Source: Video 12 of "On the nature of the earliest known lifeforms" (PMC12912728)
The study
The authors turned a Gram-positive bacterium, Exiguobacterium strain-Molly, isolated from freshwater springs within the Dead Sea, into wall-less protoplasts called EM-P. They grow EM-P in half-strength tryptic soy broth with 7% (w/v) Dead Sea Salt at 30 °C, follow its forms and life cycle by microscopy, and compare these with published images of Archaean microfossils.

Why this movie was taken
It belongs to a set of movies of live EM-P cells used to document how these cells reproduce. It is a single grey-scale panel with no visible fluorescent marker. It looks like phase contrast, which the paper uses for many EM-P images, but the caption does not state the method. The view holds a large round object with a bright halo, a long thin beaded filament reaching it, and small scattered particles. Frame interval, total duration and culture age are not given, and no clock is printed. Many frames are repeats (about 79 distinct of 334). The caption gives the scale bar as "5mm", presumably a misprint for 5 µm.

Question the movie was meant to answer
What do the round cell and the material attached to it look like, and do their shape, position or connection change during the recording?

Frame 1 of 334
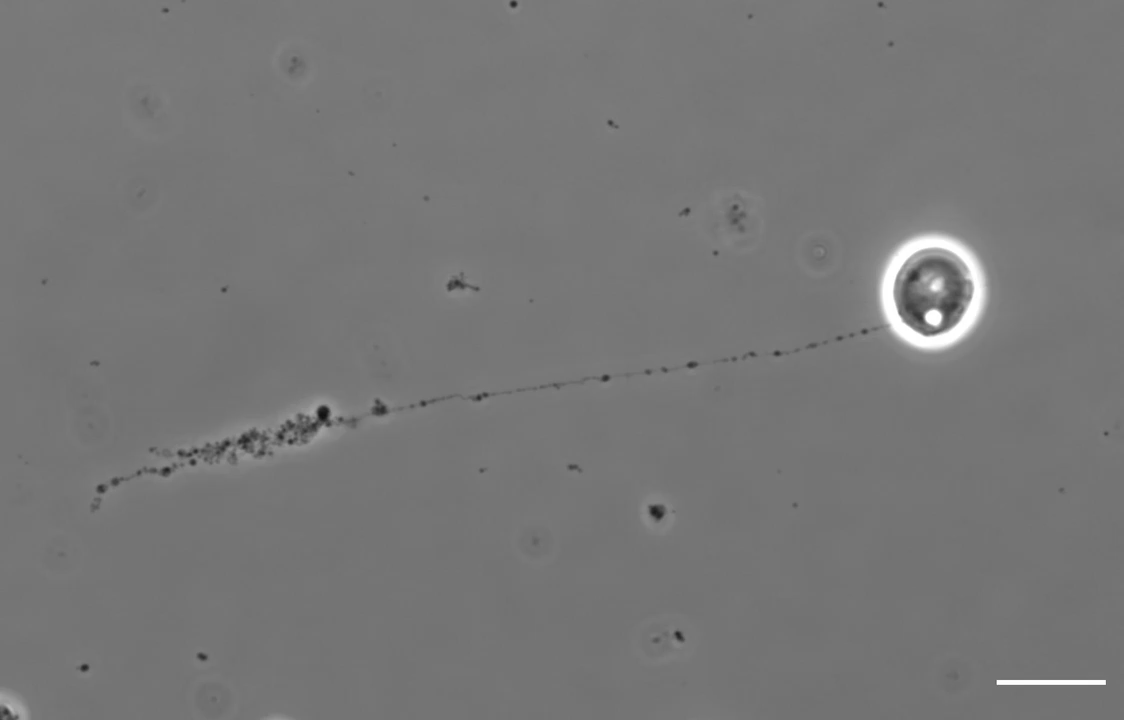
The subject is an EM-P protoplast, a bacterium without the peptidoglycan wall that normally sets cell shape and guides division. In other wall-less bacteria (L-forms), reproduction needs no dedicated division machinery: when membrane grows faster than cell volume, the surplus surface can form tubes, vesicles or strings of daughters, which surface tension and bending then pinch into beads. The movie asks whether this cell and its attached material change shape, position or connection.

At the start, the cell body is nearly spherical, as expected of a membrane-bound body with no wall, and about 3.5–4 µm across if the bar is 5 µm. It holds dark cytoplasm and phase-bright inclusions, probably internal vesicles, though contrast alone cannot identify their contents. A thin strand runs about 25 µm from its edge, with unevenly spaced beads joined by finer stretches, resembling a pearled membrane tube. It leads into a cluster of small granules and one larger dark body, possibly daughter cells or vesicles. The cell's halo hides the junction, so continuity between cytoplasm and strand is unproven.

The strand's near-straightness suggests tension, flow or adhesion to the glass. One frame cannot separate reproduction from debris of a lysed cell strung out on membrane or DNA.

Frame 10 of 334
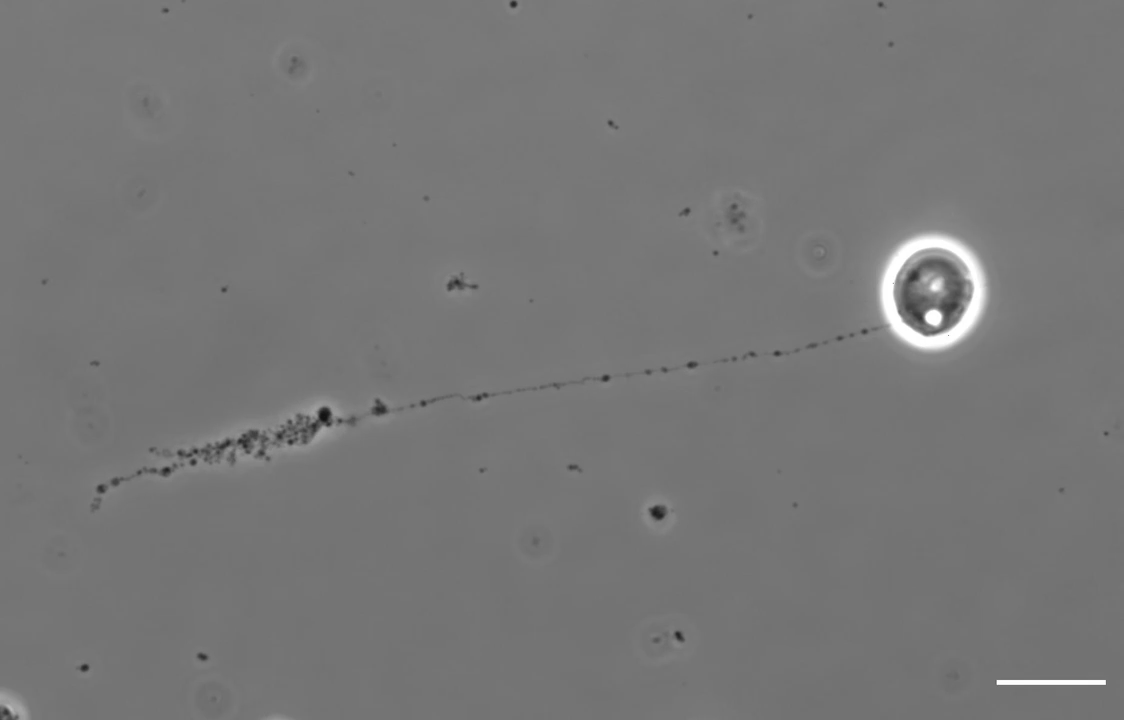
The cell and its beaded strand hold steady over this interval. The body keeps its outline and its phase-bright inclusions, and the beads keep their order and spacing, so I see no growth, fission or movement of material along the strand.

The larger dark body and some granules in the cluster shift only slightly, without net travel. This is probably thermal jostling of small bodies that are loosely held together, and it does not show that they are alive or motile.

The strand also keeps its small kinks near the cluster, where a freely suspended thread under tension should straighten and a slack one should undulate. Nearby loose particles do not drift together, so ongoing flow is an unlikely cause of its straightness. Adhesion to the glass, at least at some points, now looks more likely. With few distinct frames and no known time scale, this stillness cannot separate slow reproduction from inert remains.

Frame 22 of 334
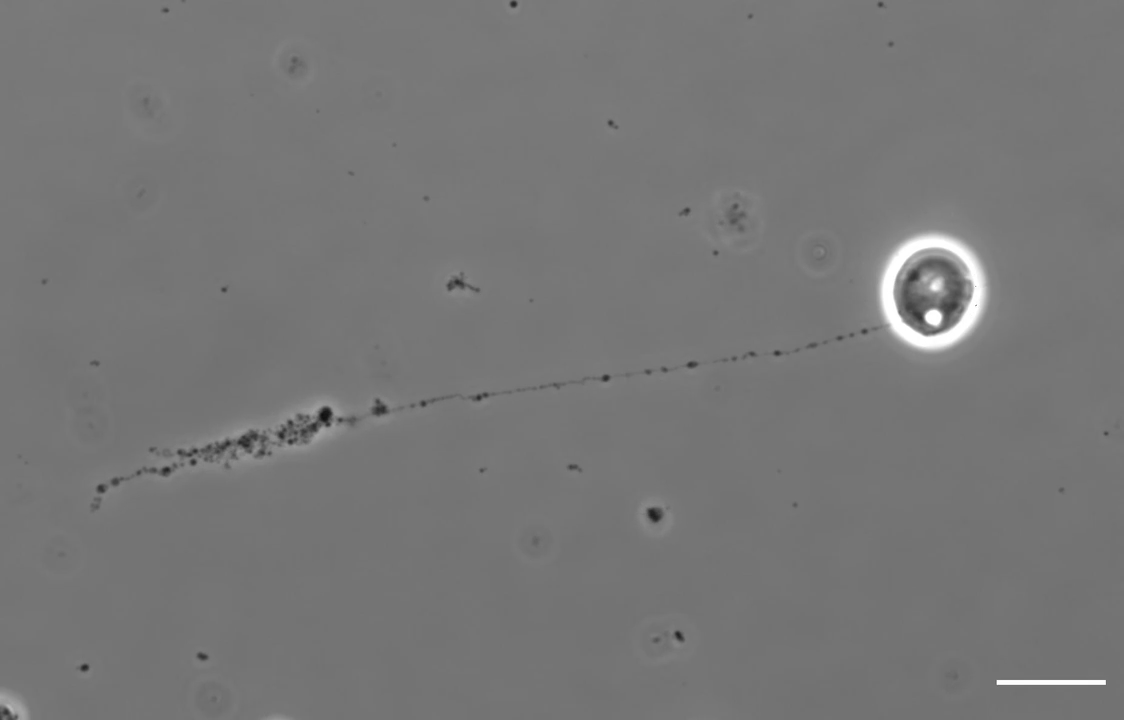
The cell and its strand again show no growth, pinching or transport. The beads keep their order and spacing right up to the cell's halo, and the cell's outline stays the same.

A loose dark body below the strand gives a useful comparison: it shifts by roughly 0.2 µm (if the bar is 5 µm) and changes its outline slightly, as a knobbly body does when it jostles and turns. A very faint speck about 0.7 µm from it swings partly round it while keeping its distance, so the speck is probably tied to the body. Whether that pair is free or weakly held, the smaller beads of the strand should jostle at least as much if they were loose, yet they stay in place. This strengthens the case that the strand is held, by the glass or by tension between its ends. The large dark body at the head of the cluster moves only slightly, so it is probably tethered too.

Inside the cell, the bright inclusion near the membrane also keeps its place. It may be pressed against the membrane or held by dense cytoplasm, but the interval may simply be too short to show movement.

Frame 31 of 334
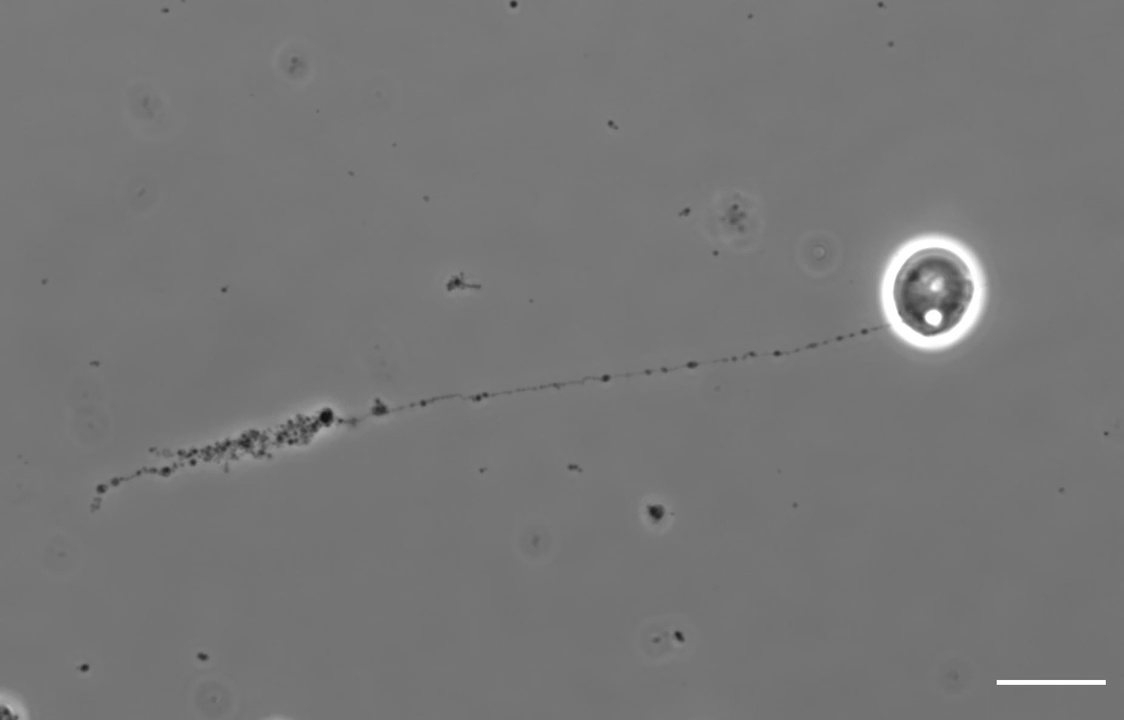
The cell and strand still show no growth, fission or transport. The cell keeps its outline and its bright inclusions, and the strand keeps its kinks and still runs up to the halo. Just beyond the kink nearest the cluster, the strand carries two adjacent beads that were already separate at the start and keep the same spacing, so they give no sign of pinching.

A small separate clump of granules above the strand gives a new clue about attachment. Its body stays nearly put while its short arm swings from slanting to nearly level, as expected if one part is stuck to the glass and the rest is free to bend in Brownian motion. The main cluster has a similar arm: a thin side chain ending in a granule straightens out from the cluster's underside. The strand may be held in a similar way, pinned at some points with small freedom between them.

The large dark body at the cluster's head again only jostles, in keeping with a tether.

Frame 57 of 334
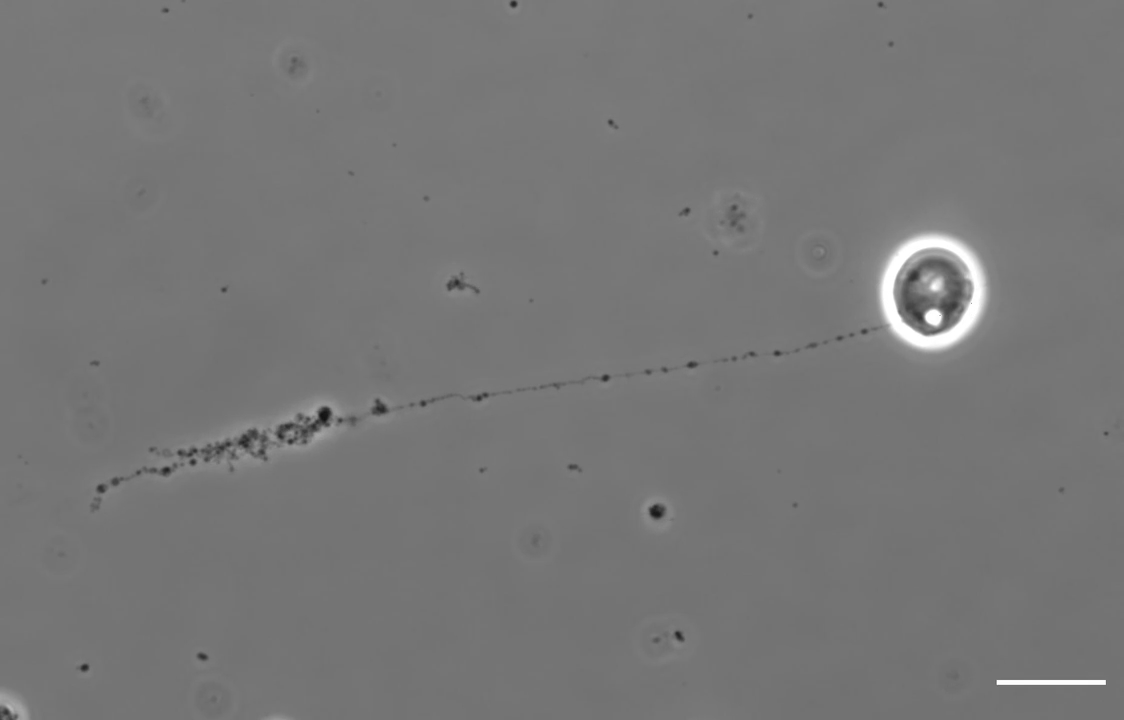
The granule cluster is the one part that rearranges, while the cell and its beaded strand show no growth, fission or transport. Just behind the large dark body, the evenly packed granules now form a looser, loop-like arrangement with clearer gaps. The dark body has moved only about 0.1–0.15 µm (if the bar is 5 µm), little more than its usual jostling. The granules are therefore not fused into a rigid mass. They are probably small bodies held by flexible links, perhaps membrane tethers or sticky material such as DNA, and shuffled by thermal motion. Rolling of the cluster or a slight focus change could also produce the loop, and I see no clear sign of new granules forming.

The separate clump's arm has swung to and fro and slants again, which supports Brownian bending over directed movement. The paired beads near the kink have not moved apart, so pinching there gains no support.

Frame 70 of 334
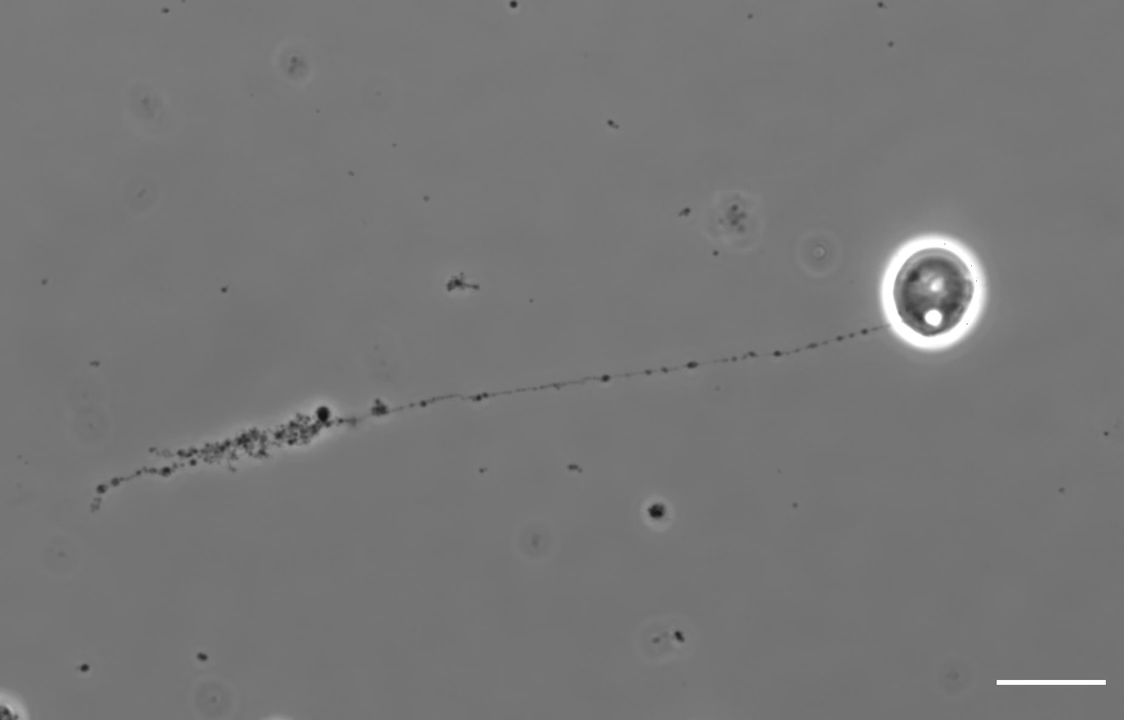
The granules behind the large dark body have closed up again, so the loop at frame 57 was a passing fluctuation and not a lasting loosening of the cluster. The gap had already narrowed partway through this interval, and the granules then stayed packed but kept shuffling, with none seen leaving. Small bodies on short, flexible links would behave this way, since thermal motion rearranges them while the links stop them dispersing. A rolling cluster could also hide the gap, and neither explanation requires living, dividing granules.

Mobility differs along the structure. The granules move most, the dark body shifts only about 0.1 µm (if the bar is 5 µm), and the beaded chain trailing beyond the cluster keeps its order and bend, as does the strand toward the cell. Those thin parts are therefore probably pinned to the glass, while the thick cluster may stand partly clear of it. The cell is unchanged, and I see no budding, fission or bead transport.

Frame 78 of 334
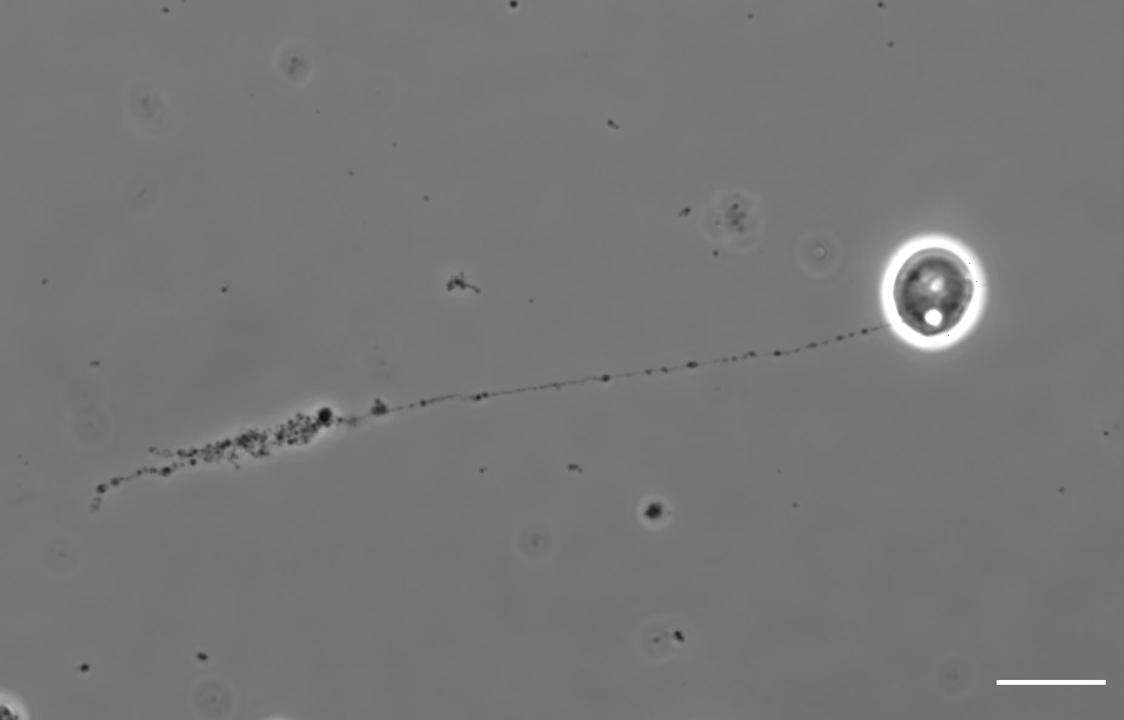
The cell and strand show no growth, fission or transport, and the small movement at the cluster's head is probably thermal. The large dark body edges toward the strand by about 0.1 µm (if the bar is 5 µm), within its earlier jostling, while the first bead and the kinks beyond it stay in place. The body therefore does not visibly push or pull the strand. A short, compliant link between them, or glass adhesion that pins the strand just past the body, would explain this. It also makes it less likely that the strand is kept straight by tension passing through the dark body.

The granules behind it shift slightly but stay packed, with none seen leaving. The separate clump's arm tilts down again from nearly level, and the loose dark body drifts about 0.15 µm with no matching movement nearby, so Brownian motion still accounts for the activity. The cell keeps its outline and bright inclusions, giving no new evidence for reproduction.

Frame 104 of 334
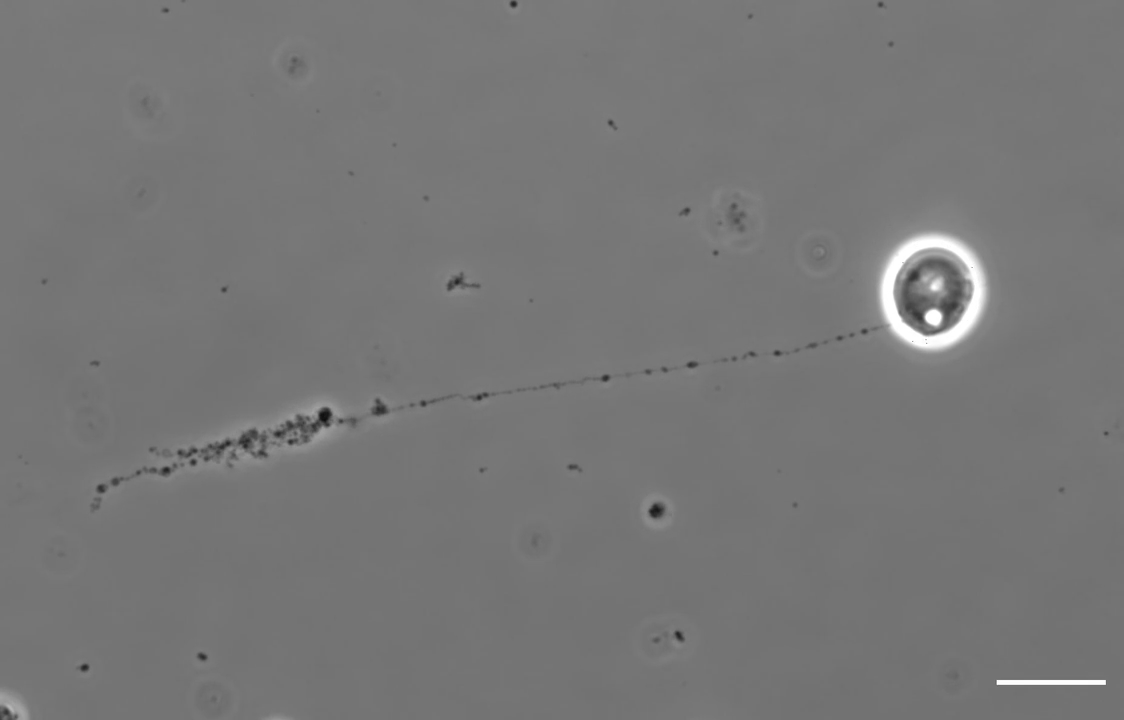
The cell and its beaded strand show no growth, fission or bead transport. The dark body at the cluster's head jostles without net travel, and the granules shuffle without any visibly leaving. The separate clump's arm rises to nearly level, falls back and rises again. That reversal points to thermal bending about a fixed base, with no sign of directed motility.

The loose dark body below the strand hovers, ending only about 0.1 µm away (if the bar is 5 µm), with its faint speck still beside it. A freely suspended particle of that size would be expected to wander roughly a micrometre within a second in a watery medium. Either this interval lasts well under a second, or the body is itself weakly held, perhaps against the glass. If the interval is that brief, the stillness says little about slow reproduction.

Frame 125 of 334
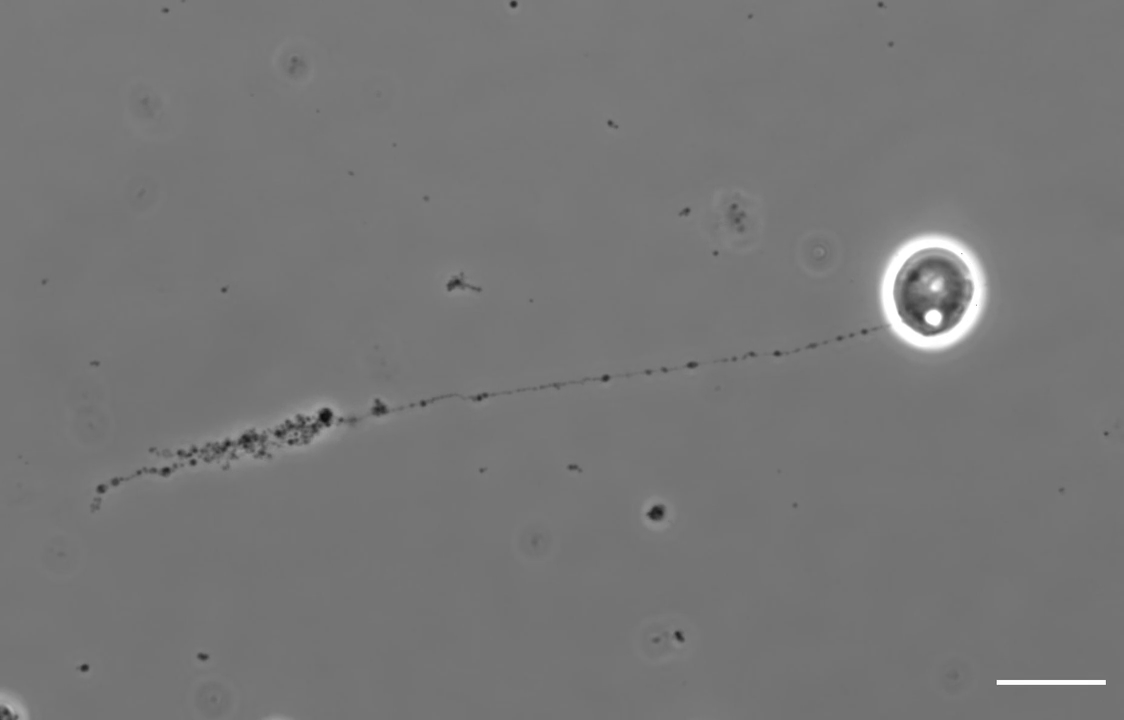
The cell and its beaded strand again show no growth, fission or transport, and the cell keeps its outline and bright inclusions. The beads near the cell keep their unequal sizes and spacing. In other fluid membrane tubes, pearls under tension can slide and merge, with small ones draining into large ones. Nothing like that is visible here, so the beads may be settled vesicles, or pinned to the glass, or the interval may be too short.

The largest movement is in the separate clump, whose arm first curls sharply upward near its middle and then relaxes to its usual downward slant. A bend that appears and disappears so readily suggests soft links between the arm's granules and needs no energy from a living cell.

The loose dark body below the strand turns and wavers back and forth within about 0.1 µm (if the bar is 5 µm). That reversal without net drift slightly favours weak tethering, although brief free diffusion remains possible. A few granules on the cluster's underside shuffle, and the dark body at its head stays attached, so the movie still offers no direct evidence of reproduction.

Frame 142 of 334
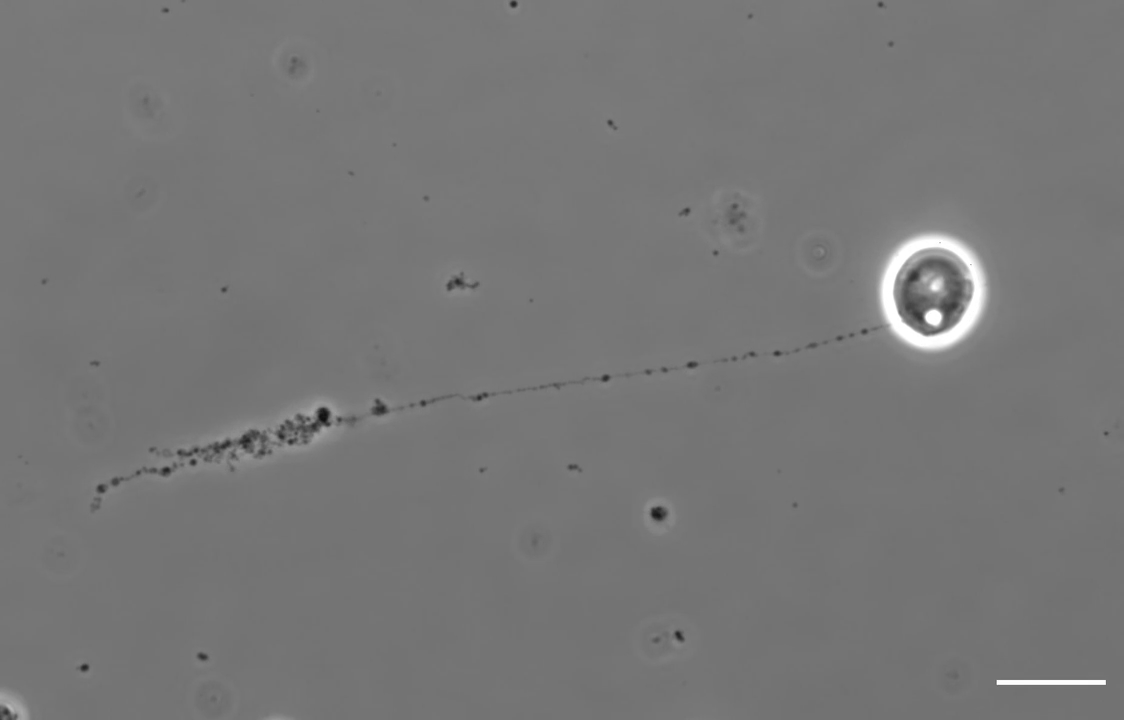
The cell and its beaded strand show no growth, fission or transport, and the separate clump again shows how flexible its links are. Its short arm rises to nearly level, dips, then rises again with its tip curled upward, so it bends along its length as well as swinging about its base. A row of granules joined by soft links, such as thin membrane necks or DNA, would do this in thermal motion; a stiff rod would not. A stiff, permanently bent arm turning on its base would look short whenever it looked straight, but here the straight arm is at least as long as the curled one, so real bending is the better reading.

If the strand's links are equally soft, which is a guess from their similar look, its fixed kinks and bead positions would need pinning to the glass or tension between pinned points. The dark body at the cluster's head shifts only about 0.1 µm (if the bar is 5 µm) and stays attached, and the loose dark body wavers and turns by a similar amount. Neither gives evidence of reproduction.

